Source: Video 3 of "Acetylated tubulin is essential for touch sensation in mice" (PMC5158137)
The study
The authors delete the α-tubulin acetyltransferase Atat1 from mouse peripheral sensory neurons and examine touch behaviour, nerve recordings, neuron structure, axonal transport and cell mechanics.

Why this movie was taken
It is part of a check on general neuronal function, here the transport of a neurotrophin with its receptor. Cultured dorsal root ganglion (DRG) neurons grew neurites through the microchannels of a two-chamber microfluidic chip for 3-5 days. NGF coupled to quantum dots (Qdot 655) was added to the axon chamber for 1 h, then imaged by confocal microscopy at 37°C. Bright orange spots are the NGF quantum dots; neurites are not separately labelled. Left: Control (Avil-Cre::Atat1 fl/+). Right: Atat1 cKO (Avil-Cre::Atat1 fl/fl). Each panel has a clock, 00:00 at the start and 02:58 in the last left frame, probably min:s, though the methods state 100 s recordings with 300 ms exposures. The right panel is black in the last frame. Scale and which side faces the cell bodies are not given.

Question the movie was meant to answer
How do NGF quantum dots move along neurites with and without Atat1?

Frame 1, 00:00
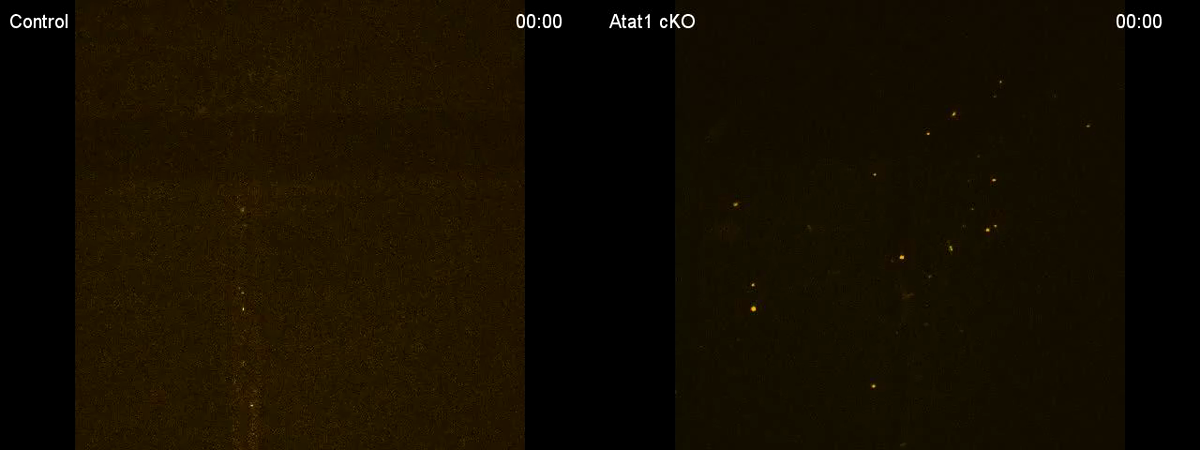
Sensory neurons from the dorsal root ganglion have taken up NGF at their axons, and the cargo to follow is the NGF-Qdot. Normally NGF binds TrkA on the axon terminal, is internalised with its receptor, and travels in signalling endosomes that dynein pulls along microtubules to the cell body, where the signal supports survival and gene expression. Axonal microtubules point their plus ends distally, so dynein's travel is retrograde. Atat1 acetylates α-tubulin at lysine 40, inside the microtubule lumen. In other cells this mark has been reported to favour motor binding and transport, so the test is whether endosomes still run without it.

At time zero, control NGF-Qdots lie in a narrow file, as expected if they sit in one neurite or a tight bundle following a channel. In the Atat1 cKO, puncta are more scattered, some roughly along an oblique line, so they probably occupy several neurites, though some may be stuck to the substrate. Puncta differ in brightness, perhaps through Qdot number per endosome or focus. NGF label is therefore present in both cultures, but the unequal backgrounds and neurite layouts make spot counts a poor comparison. One frame cannot show which puncta are moving, or which way the cell bodies lie.

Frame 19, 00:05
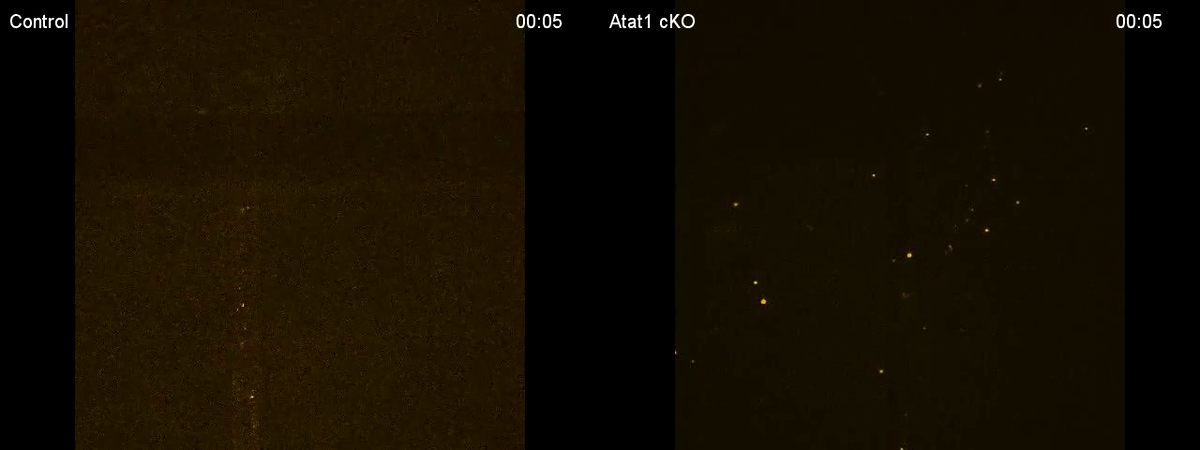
NGF-Qdots are travelling along neurites in both genotypes, so loss of Atat1 has not stopped this transport. In the Atat1 cKO, one punctum runs steadily along the oblique line throughout the interval. Another sits beside a stationary neighbour for about a second, then leaves it and keeps going. The bright central punctum waits until near the end before stepping forward, so stillness can be a pause rather than sticking to the substrate. In the control file, fainter puncta also advance along the neurite, one of them catching up with a nearly stationary one.

Clear movers head the same general way within each culture. Diffusion would not give that, but dynein pulling signalling endosomes would, so the cell bodies probably lie ahead of them. Pauses may reflect motors detaching, opposing kinesin or obstacles. Several puncta in each culture barely move, and these may be tethered or outside neurites. The Atat1 cKO shows longer displacements, but a few puncta over five seconds without a scale cannot establish a speed difference.

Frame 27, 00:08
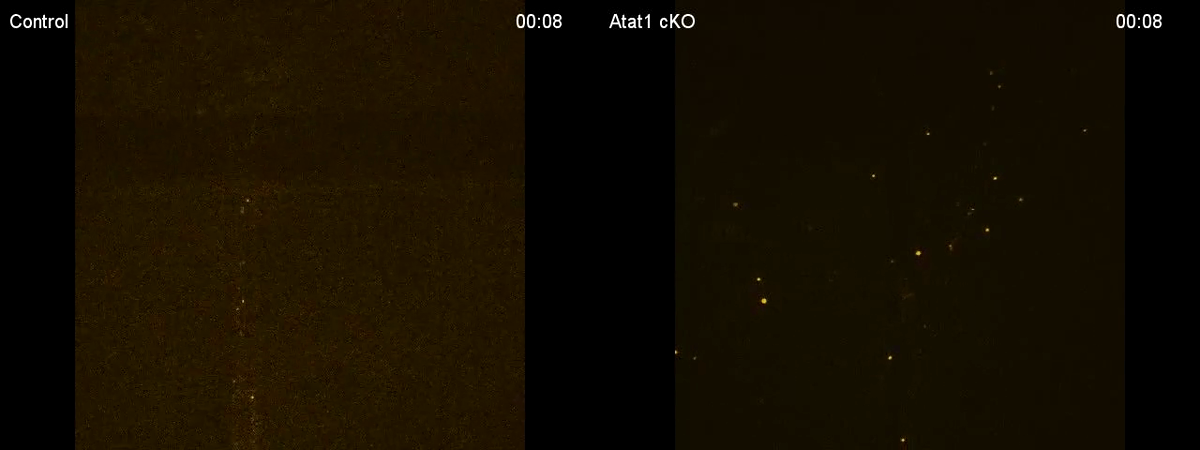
Signalling endosomes continue along neurites in both genotypes, still mostly in one direction per culture, as expected for dynein-driven transport. In the Atat1 cKO, the bright central punctum that had been waiting moves on, then slows again, supporting the idea that it was paused cargo. The punctum below it advances smoothly and travels about twice as far, while the one that left its stationary neighbour now creeps.

In the control, the leading punctum of the upper pair pulls away from its partner. A second punctum edges forward, while the lowest bright one stays put. Close approaches therefore need not mean that endosomes have fused or become trapped.

At the far end of the oblique line in the cKO, one punctum backs up slightly as another advances beside it, qualifying the earlier one-way picture. Probably kinesin briefly wins, or its neurite curves. Steady neighbours argue against stage drift. Robust movement in the cKO suggests that Atat1 is dispensable for moving this cargo, though acetylation itself is not imaged and subtle speed effects remain untested.

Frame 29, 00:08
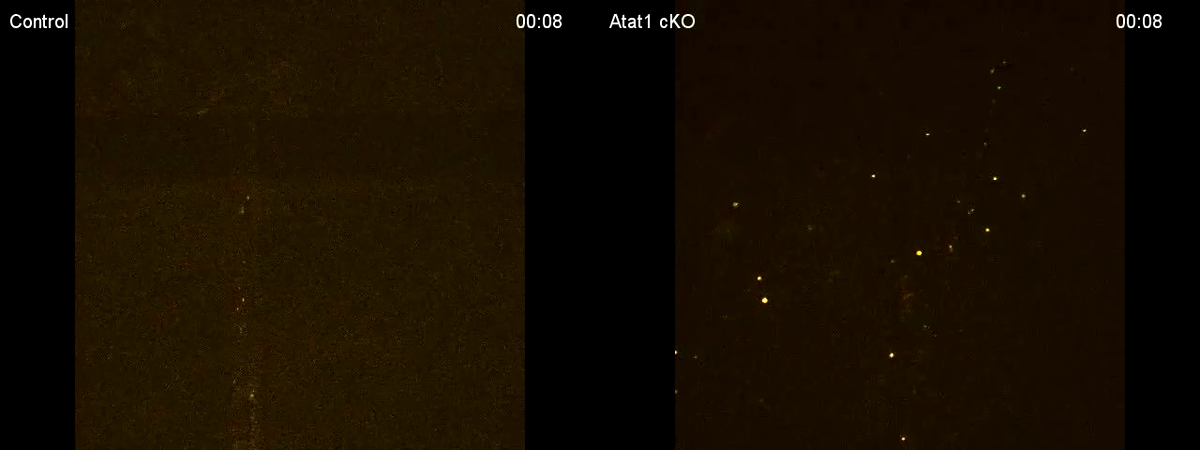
Endosome transport carries on unchanged in both genotypes over this interval of under a second, with part of the cargo creeping and the rest parked. In the Atat1 cKO, the punctum to the side of the oblique line makes the clearest advance, moving a little further in each frame. The lower punctum also inches forward, more slowly than its earlier run, while the bright central one barely shifts. In the control, the leading punctum of the upper pair edges ahead, and the lowest bright one hardly moves. These differences fit endosomes that engage dynein independently, each with its own runs and pauses, although steps this small cannot separate slow transport from jitter.

NGF-Qdots across the cKO brighten together, stationary ones included, as the background changes, so this is a display or compression effect rather than new uptake. Faint puncta that now stand out may have been there already. Nothing here adds evidence for a speed difference.

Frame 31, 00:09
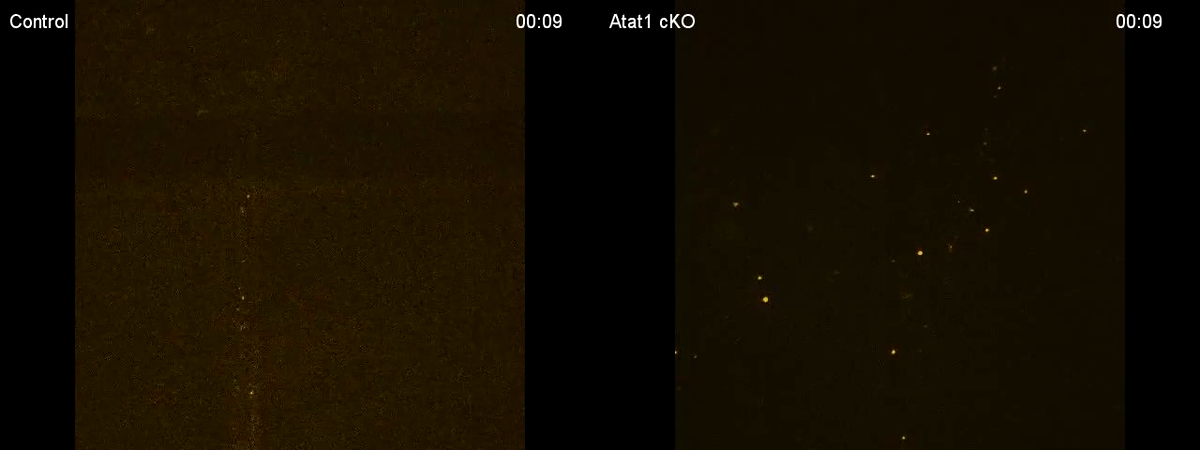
Signalling endosomes keep making short, independent advances in both genotypes. In the Atat1 cKO, the punctum to the side of the oblique line continues its steady run, and the lower punctum still creeps the same way. Near the far end of the line, a faint punctum edges forward while the one just behind it stays put, so the slight backing-up seen there earlier has not become sustained reverse transport. The bright central punctum is almost still. In the control, the leading punctum of the upper pair inches ahead while its partner holds position, and the lowest bright one may have begun to creep, though that step is close to jitter.

Steady movement beside parked neighbours fits dynein engaging each endosome separately, and it continues without Atat1. NGF-Qdots in the cKO dim together with the background, reversing the earlier brightening, so neither change reports NGF uptake or loss. The interval is too short to compare speeds.

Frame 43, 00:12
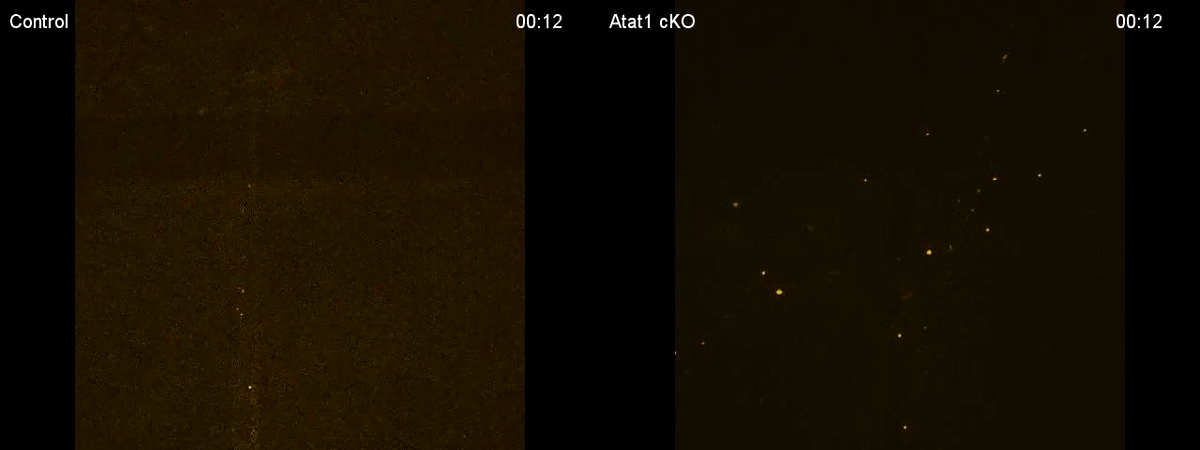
Signalling endosomes keep running in both genotypes, and more of the cargo now joins in. In the Atat1 cKO, the punctum beside the oblique line makes the longest advance, the lower punctum resumes a clear run, and the bright central one creeps forward. The largest punctum steadily leaves its slower neighbour, while several others remain parked, which argues against drift. In the control, the lowest bright punctum does advance slowly, confirming the creep suspected earlier, and a punctum in the middle of the file draws level with a stationary one while the upper leader continues ahead.

One cKO punctum off the oblique line steps backward early, then nearly stops, against the general direction. Probably kinesin briefly outpulls dynein, or its neurite bends. At the line's far end, the leader advances while the one behind barely moves. Engagement and pausing of cargo therefore continue without Atat1, but a speed comparison needs a scale and more tracks.

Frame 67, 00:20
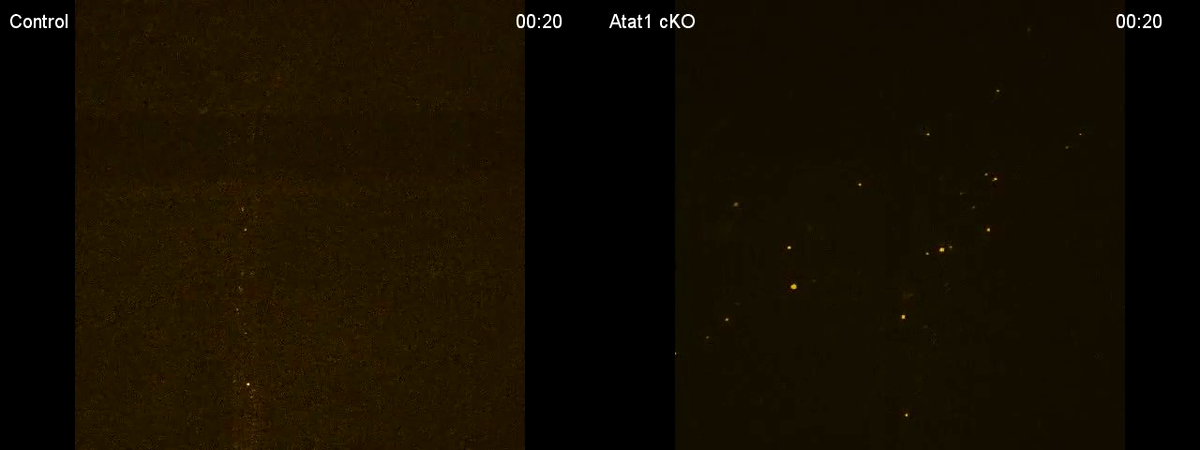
Signalling endosomes keep running in both genotypes, and parked cargo does not block moving cargo. In the control file, one endosome draws level with a parked one and leaves it behind, so the two probably use different microtubules or neighbouring neurites. Another closes on a second parked punctum, and the lowest bright one only creeps. The former leader fades after about 00:15, through defocus or low signal, so its fate is unknown.

In the Atat1 cKO, the largest punctum's neighbour, slower before, now outruns it, while the lower punctum waits until about 00:16 and then runs. Such switching suggests that speed reflects changing motor engagement rather than a fixed property of each endosome. Faint puncta also follow others along similar paths, consistent with shared neurites.

Two cKO puncta shift slightly backward, one slowly toward an approaching endosome and one in a single step, perhaps through kinesin or motor slippage. Most movement stays one-way, so Atat1 is not required for sustained transport, but relative speed remains open.

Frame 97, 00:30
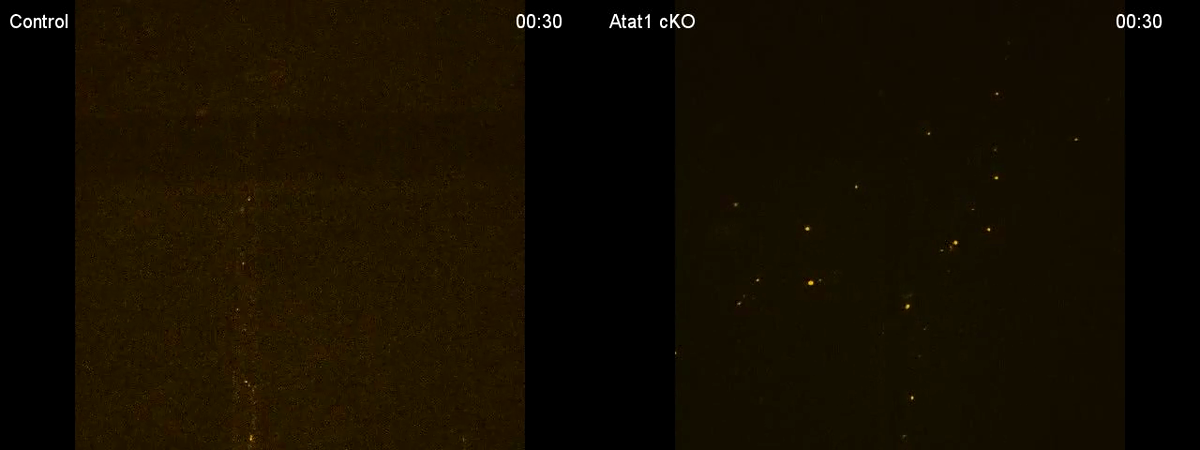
Signalling endosomes keep overtaking parked cargo in both genotypes, so passing is common in either culture. In the control, the endosome that was closing on the second parked punctum draws level around 00:25 and emerges ahead of it by 00:28. In the Atat1 cKO, two faint endosomes run one behind the other: the first passes a parked punctum at about 00:23, and the second reaches it by 00:30. At the far end of the oblique line, a dimmer endosome also passes its bright, stationary neighbour. The passing cargo probably uses parallel microtubules or adjacent neurites.

Fresh NGF-Qdots enter from behind in both cultures, on the side expected to be distal, which supports continuing retrograde supply. The bright central cKO punctum waits until about 00:26, then steps forward.

The cKO puncta that slip backward do so only briefly or slightly, including one that drifts back after another endosome meets it, though identities are uncertain at contact. Motor detachment or brief kinesin pulling could explain this. Relative speed remains unresolved.

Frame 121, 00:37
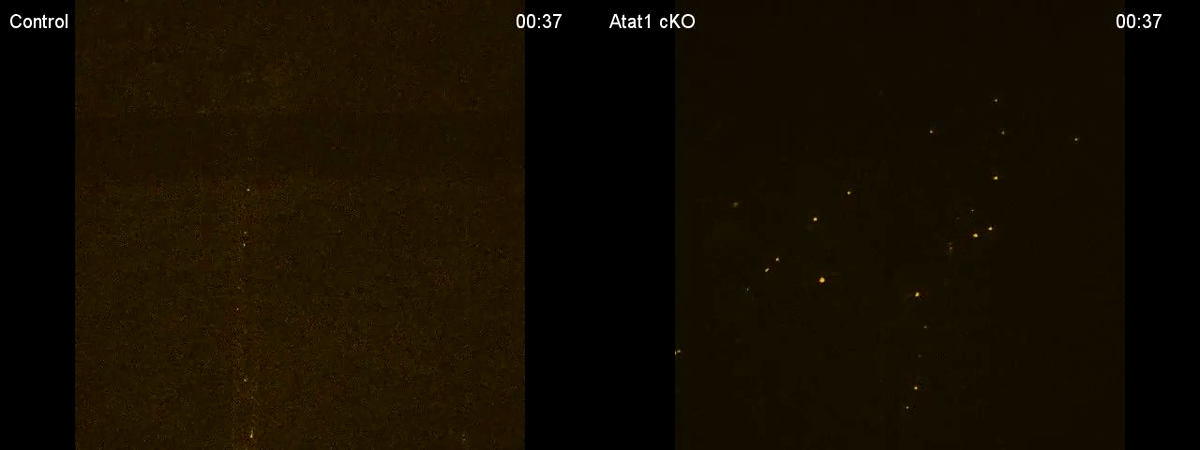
Signalling endosomes keep running in staggered bouts in both genotypes, and one Atat1 cKO cargo now backs up for longer than before. In the cKO, the lowest punctum runs forward until about 00:33 and then stalls, while the bright one midway along the oblique line creeps and then accelerates toward its parked neighbour. Nearer the line's far end, a faint endosome waits until about 00:35 and darts ahead. This timing fits dynein engaging each cargo separately.

The two cKO endosomes running in file continue together, the follower closing the gap. The largest punctum reaches its faint companion at about 00:32, after which they cannot be resolved; overlap is as likely as fusion.

From about 00:30, a punctum off the line drifts slowly backward. It is the one that stepped backward near 00:10 and 00:17, so its reversals are repeated rather than isolated slips. Kinesin, or a differently oriented neurite, could explain it.

In the control, the leader pulls away from the parked punctum it has just passed, and two followers advance steadily behind. The parked punctum does not vanish: it edges forward between about 00:33 and 00:38 and dims, perhaps through defocus.

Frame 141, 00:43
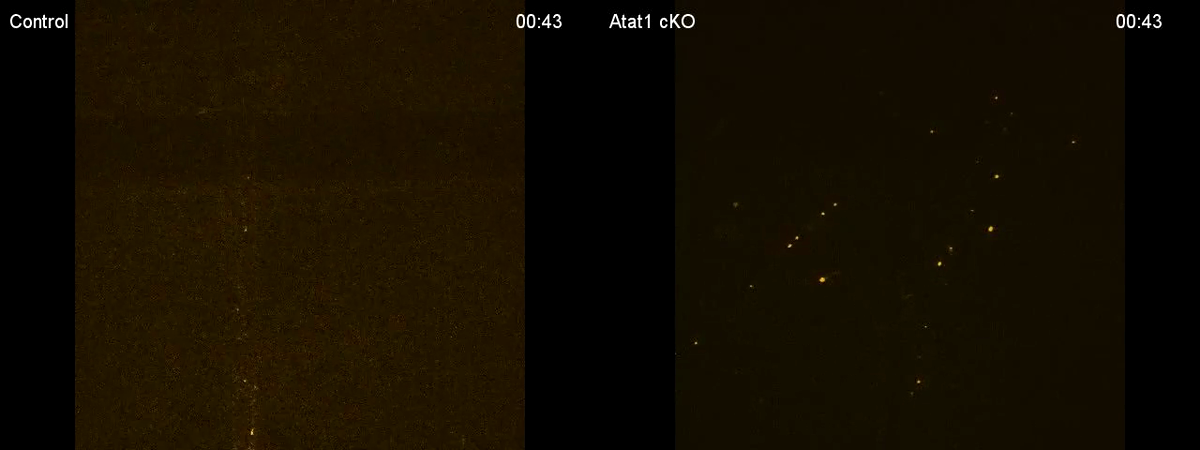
Signalling endosomes keep converging and running without Atat1, and the backward drift in the cKO now looks sustained. The Atat1 cKO punctum that appears to be the earlier reverser moves steadily backward toward one creeping forward, with the two file-runners advancing behind it along roughly the same path. Opposite travel on one line makes a bend in its neurite less likely. Kinesin could be winning, though an oppositely oriented neurite in the bundle remains possible.

On the oblique line, one bright cKO endosome slows as it nears its parked neighbour, and by 00:42–00:43 they form a single spot, through overlap or fusion. Another behind them runs almost continuously. A newly entered endosome runs until about 00:41 and stalls, again fitting intermittent dynein engagement.

In the control, a follower catches a slower endosome by 00:43, while the leader edges ahead and fades and another stays parked. Both genotypes therefore show runs, pauses and catching-up; relative speed remains unresolved.

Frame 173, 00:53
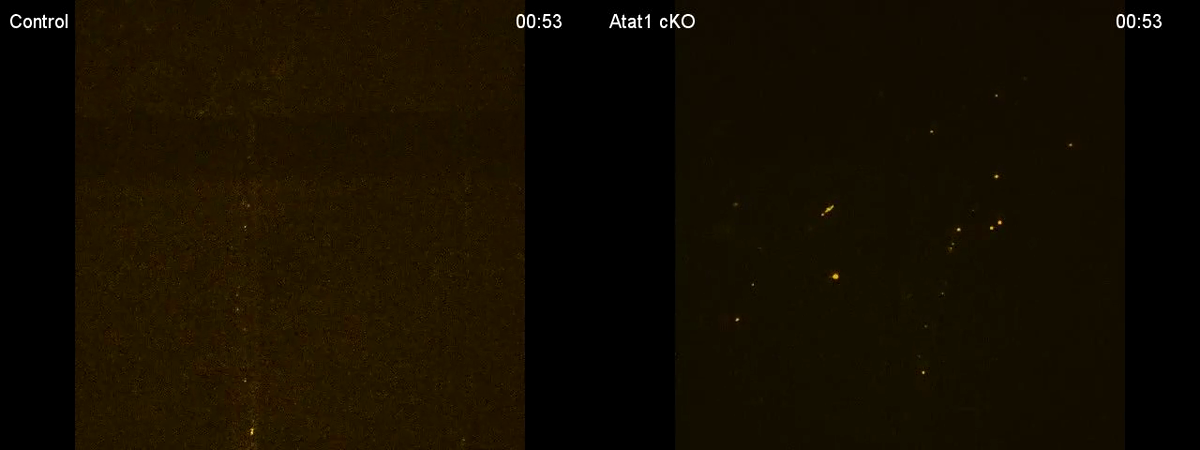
Signalling endosomes that met earlier now separate in both genotypes, so at least some encounters are passing rather than fusion or trapping. In the Atat1 cKO, the single spot on the oblique line resolves into two by about 00:48: one punctum edges ahead while its neighbour stays parked, so the earlier merger was most likely overlap. Behind them, another endosome reaches a faint neighbour at about 00:45, lingers, then runs clear by 00:53. In the control, an endosome slowly leaves its parked companion from about 00:47, and another reaches a second parked punctum near 00:50 and appears beyond it by 00:53.

Elsewhere in the cKO, the two file-runners close on the nearly stationary punctum as the reverser creeps back toward it. By 00:53 they form a short, unresolved cluster, so their identities are lost. A lone endosome makes the longest steady run and the largest punctum creeps forward. Dynein-type runs and pauses thus persist without Atat1, but relative speed remains unresolved.

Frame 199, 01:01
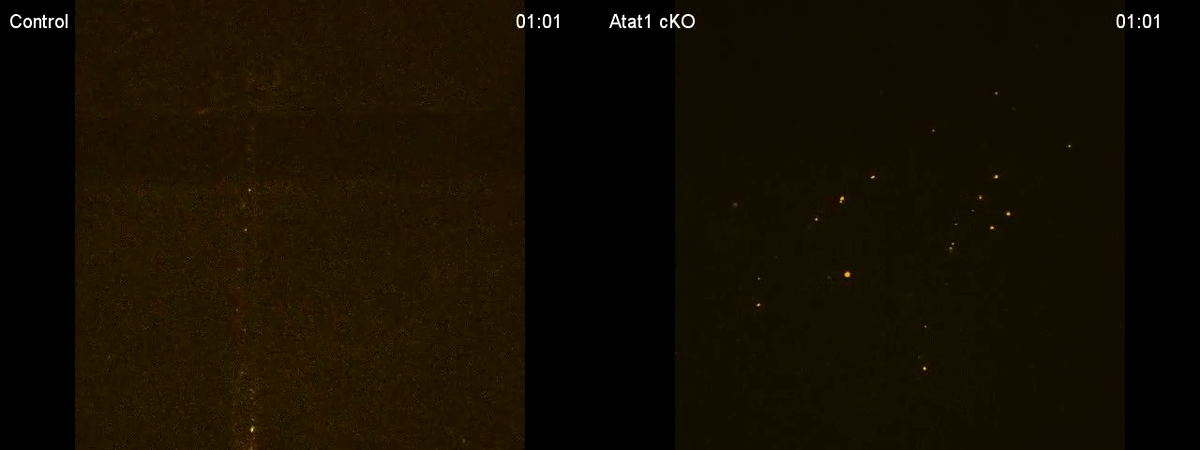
Signalling endosomes disentangle from a crowded stretch of neurite in the Atat1 cKO, so the cluster seen at 00:53 was mostly a traffic encounter rather than fusion. By 00:56 it resolves into several puncta. One runs steadily ahead, while another moves slowly backward until about 00:57 and then nearly stops behind the group; it is probably the earlier reverser, although its identity was lost in the cluster. Two others converge again and are barely separable by 01:01. Cargo can therefore leave the same place in opposite directions, as expected if each carries its own balance of dynein and kinesin, or if antiparallel neurites share the bundle.

Run-and-stall behaviour appears in both genotypes. A control endosome midway along the file advances until about 00:57, then parks, while the upper leader pulls away from a stationary one. On the cKO oblique line, one endosome runs until about 00:59 and stalls; another leaves its parked neighbour. Pausing is thus not peculiar to loss of Atat1, though its frequency remains unmeasured.

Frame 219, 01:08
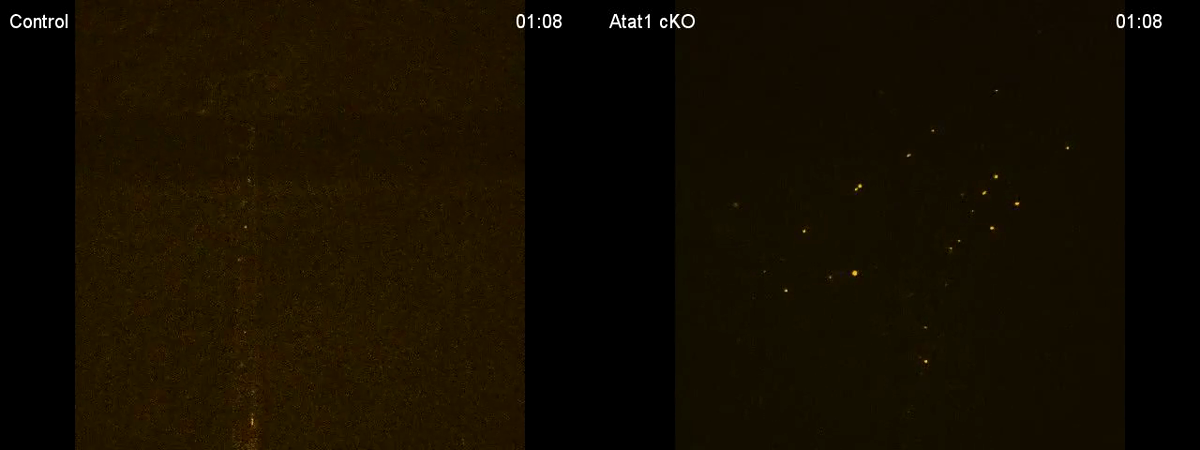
Signalling endosomes mostly keep running toward the presumed cell bodies in both genotypes, while the Atat1 cKO reverser, after its pause, resumes backward travel. It moves mainly between 01:02 and 01:06, then slows, while cargo ahead and behind advances, so drift cannot explain it. On a steeper neurite in the same field, a faint endosome runs backward at about the pace of forward runners, past a bright one creeping forward. Fast, directed travel of this kind fits kinesin pulling, though an oppositely oriented neurite in the bundle remains possible. In hippocampal axons, too, Rab5 endosomes move both ways with a strong retrograde bias (PMC6385319).

The pair that overlapped at 01:01 comes apart as the brighter endosome passes the fainter, favouring overlap over fusion. The two then advance almost in step, probably along one track. The endosome in front of them speeds up after about 01:03, and the one near the rear of the field runs steadily.

In the control, the upper leader and the lowest bright endosome creep forward, and another, parked until shortly before this interval, advances slowly. Faint parked puncta flicker in place without leaving.

